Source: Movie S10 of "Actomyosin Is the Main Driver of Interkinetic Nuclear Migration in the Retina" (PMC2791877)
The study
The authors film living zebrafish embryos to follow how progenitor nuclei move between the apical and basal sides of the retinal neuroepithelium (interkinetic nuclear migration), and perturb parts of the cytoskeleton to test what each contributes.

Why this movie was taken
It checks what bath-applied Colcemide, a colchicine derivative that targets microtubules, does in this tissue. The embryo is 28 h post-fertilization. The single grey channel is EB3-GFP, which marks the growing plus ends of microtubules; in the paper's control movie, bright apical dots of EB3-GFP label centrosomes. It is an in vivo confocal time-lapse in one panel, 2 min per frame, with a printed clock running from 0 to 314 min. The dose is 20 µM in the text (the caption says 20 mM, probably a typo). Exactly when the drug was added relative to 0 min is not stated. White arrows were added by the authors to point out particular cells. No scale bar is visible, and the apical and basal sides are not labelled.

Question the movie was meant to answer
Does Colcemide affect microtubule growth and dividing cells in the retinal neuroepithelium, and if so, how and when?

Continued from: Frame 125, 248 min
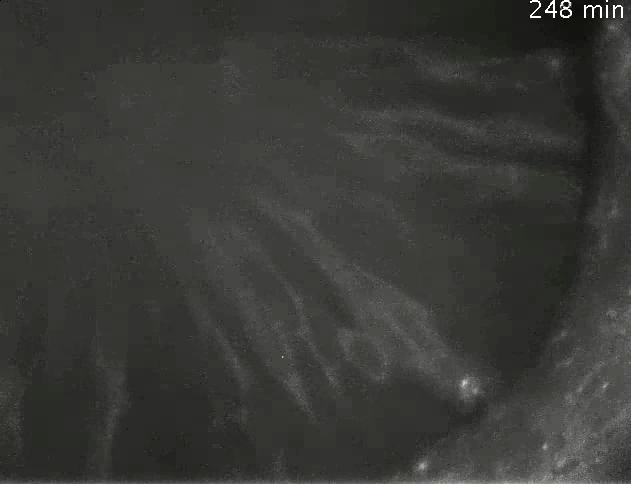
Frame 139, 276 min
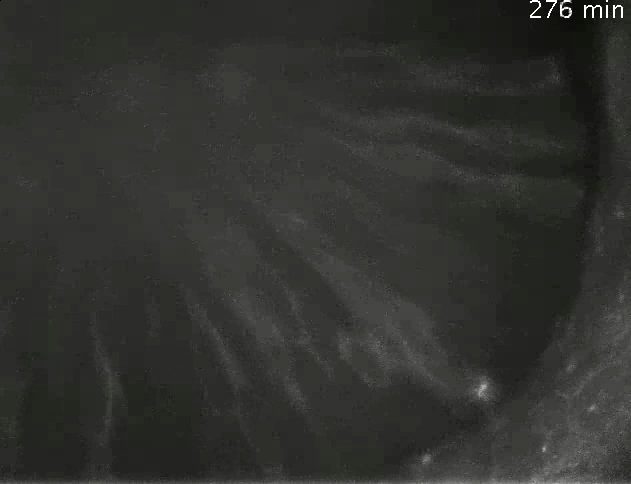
The arrested progenitor's spindle remnant is closing up rather than dividing. The authors' arrow marks the cell again at 252 min, about 100 minutes after it rounded up near 154 min; by 276 min it has spent two hours in this state, against roughly 20 minutes for earlier mitoses. The ring seen before is lost: EB3 is one compact focus at 252 min, an irregular arc at 258 min, two spots lying close together at 262-274 min, and a short bright bar at 276 min. If the two spots are its poles, they are converging, the opposite of anaphase, as expected when too few growing microtubules remain to keep them apart. In other cells, unattached chromosomes keep the spindle checkpoint active, and that probably blocks anaphase here. A collapsed spindle tumbling in the cell would look similar, and no furrow or elongated interphase shape appears.

Interphase progenitors still show smooth EB3 without dashes, so growth has not visibly recovered. The dark oval beside the arrested cell remains outlined in nearly the same place. If it is a nucleus, it is hardly moving. The second mitotic progenitor's EB3 only flickers near detection.

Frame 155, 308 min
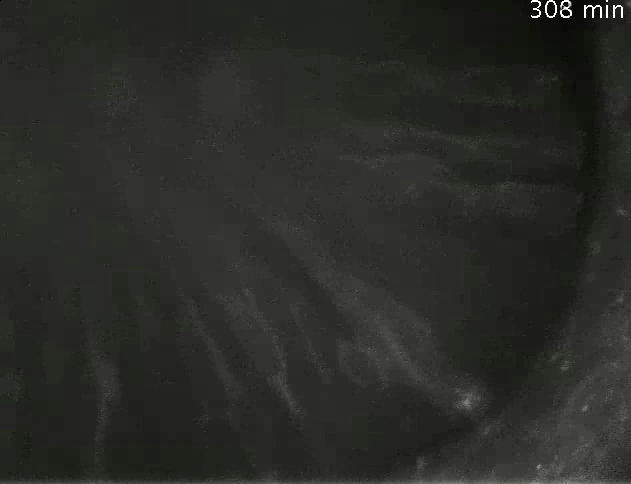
The arrested progenitor's EB3 has gathered onto a single focus, probably because its poles have collapsed together. The short bar gives way to one bright focus by 280 min, which stays to about 306 min with a faint halo and, at times, short rays, as at 286 and 298 min, before becoming more irregular at 308 min. One central focus with short rays is what a monopolar, collapsed spindle would show: centrosomes that still nucleate microtubules but cannot grow them long enough to stay apart. The cell has now been in this state for about two and a half hours, with no furrow. A cell that slipped back into interphase with a bright apical centrosome would look much the same, since its rounded outline is only a faint halo and DNA is unlabelled, so continued arrest is less certain here than during the ring stage.

Interphase progenitors keep smooth EB3 along their processes without dashes, so plus-end growth shows no recovery. The dark oval nearby stays outlined in almost the same position, still consistent with a nucleus that is not migrating. The focus's late fading accompanies dimming across the tissue, so it does not by itself show further microtubule loss.

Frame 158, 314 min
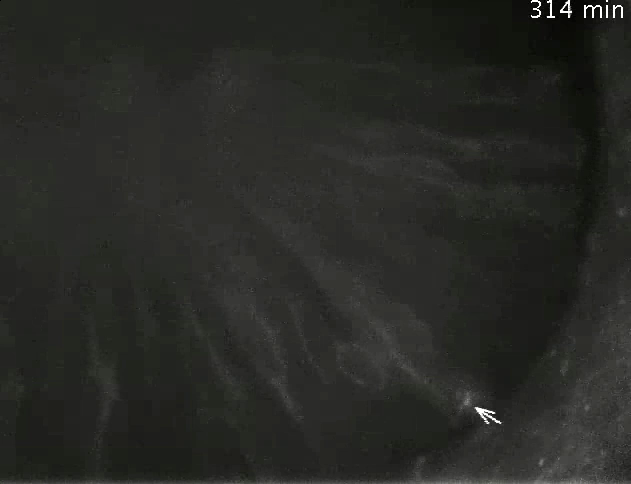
The apical progenitor ends the movie probably still held in mitosis, about 160 minutes after rounding up, against roughly 20 minutes for earlier mitoses. Its EB3 stays one small, irregular cluster in a faint halo through 310-314 min, with no pole separation or furrow. The authors' arrow on it at 314 min supports their having followed one cell, but an interphase cell with a bright apical centrosome remains possible. Its fading accompanies dimming throughout the tissue.

Interphase progenitors keep smooth EB3 without dashes, so plus-end growth has not recovered.

Over the whole movie, progenitors divided or left mitosis on time early; one that rounded at 110 min took about 40 minutes; most EB3 dashes were lost from about 130 min; and two cells that entered mitosis later, near 154 and 174 min, were not seen to complete it. In the better-followed one a short bipolar spindle gave way to a ring and then to a single focus. That order fits Colcemide gradually suppressing microtubule growth until spindles fail. Centrosomes apparently kept some EB3. The unknown time of drug addition, bleaching and the small number of cells limit this conclusion.

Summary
Retinal progenitors span the neuroepithelium from its basal side, probably next to the lens, to the apical surface, where they round up and divide. EB3-GFP binds growing microtubule tips, so dashes along each cell report polymerization, and bright apical spots are probably centrosomes. Until about 106 min microtubules kept growing and spindles worked: rounded cells left mitosis after roughly 20 minutes, and one separated its poles at 88-94 min, nearly doubling their distance, then formed two probable daughters by 102-106 min. The outer tissue turned smooth from 108 min, and interphase progenitors lost their dashes from about 130 min; by 208 min EB3 was diffuse along their processes. Mitosis failed in steps. A progenitor that rounded at 110 min stayed round for about 40 minutes. One that rounded near 154 min built only a short bipolar spindle, its poles about 60% of the normal distance apart until 188 min; this became a ring of EB3 around a dark centre to about 246 min and a single focus by 280 min. That is probably an arrest of up to 160 minutes with gradual spindle collapse. A second cell, rounded near 174 min, also never separated its poles while it could be followed. Dashes never recovered.

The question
The movie answers this partly. Colcemide probably suppresses microtubule growth and then blocks mitosis before anaphase, while still allowing entry. Dashes at 0, 62 and 108 min against smooth EB3 at 208 min show the loss of growth; dashes as strong as those at 62 or 122 min would still stand out in the haze and noise of 208 min, so dimming alone is an unlikely cause. Anaphase at 88-94 min, against a cell that stayed undivided from about 154 to 314 min, shows the mitotic effect. Untreated zebrafish retinal progenitors take 29 minutes on average and at most about 36 (PMC3814721), so even the 40-minute cell is slow. The delay could reflect slow drug penetration, but the time of addition is unknown. Comets cannot be tracked at 2-minute intervals, chromosomes are unlabelled, and only one delayed and two undivided cells were seen. Late in the movie, slippage into interphase cannot be told from arrest.

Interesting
1. Compact EB3 spots, probably centrosomes, outlast the dashes in both the progenitors and the outer tissue (208 min). Centrosomes may hold EB3 without growth, or still nucleate very short microtubules. The persistence is fairly certain, the cause is not. Photobleaching recovery with a γ-tubulin or centrin marker, and fixed tubulin staining, would separate these.

2. Interphase progenitors keep their long, thin processes for well over an hour after losing dashes, and a dark oval that is probably a nucleus stays in nearly the same place from about 152 to 310 min. Stable microtubules, actin or adhesion may maintain their shape. I am moderately sure of the shape, less so of the nucleus; one slow nucleus does not show that migration stops. Staining for acetylated tubulin, and a nuclear and membrane marker with Colcemide and actin inhibition, would test this.

3. The arrested spindle seems to fail in order: short and bipolar, then a ring, then one focus. Growing microtubules may be needed first to push poles apart and later merely to keep them apart, or the cell may have slipped into interphase and kept a bright centrosome. The order is clear in one cell, its meaning is not. Imaging EB3 with histone and centrin markers in three dimensions, while varying the dose, would tell.

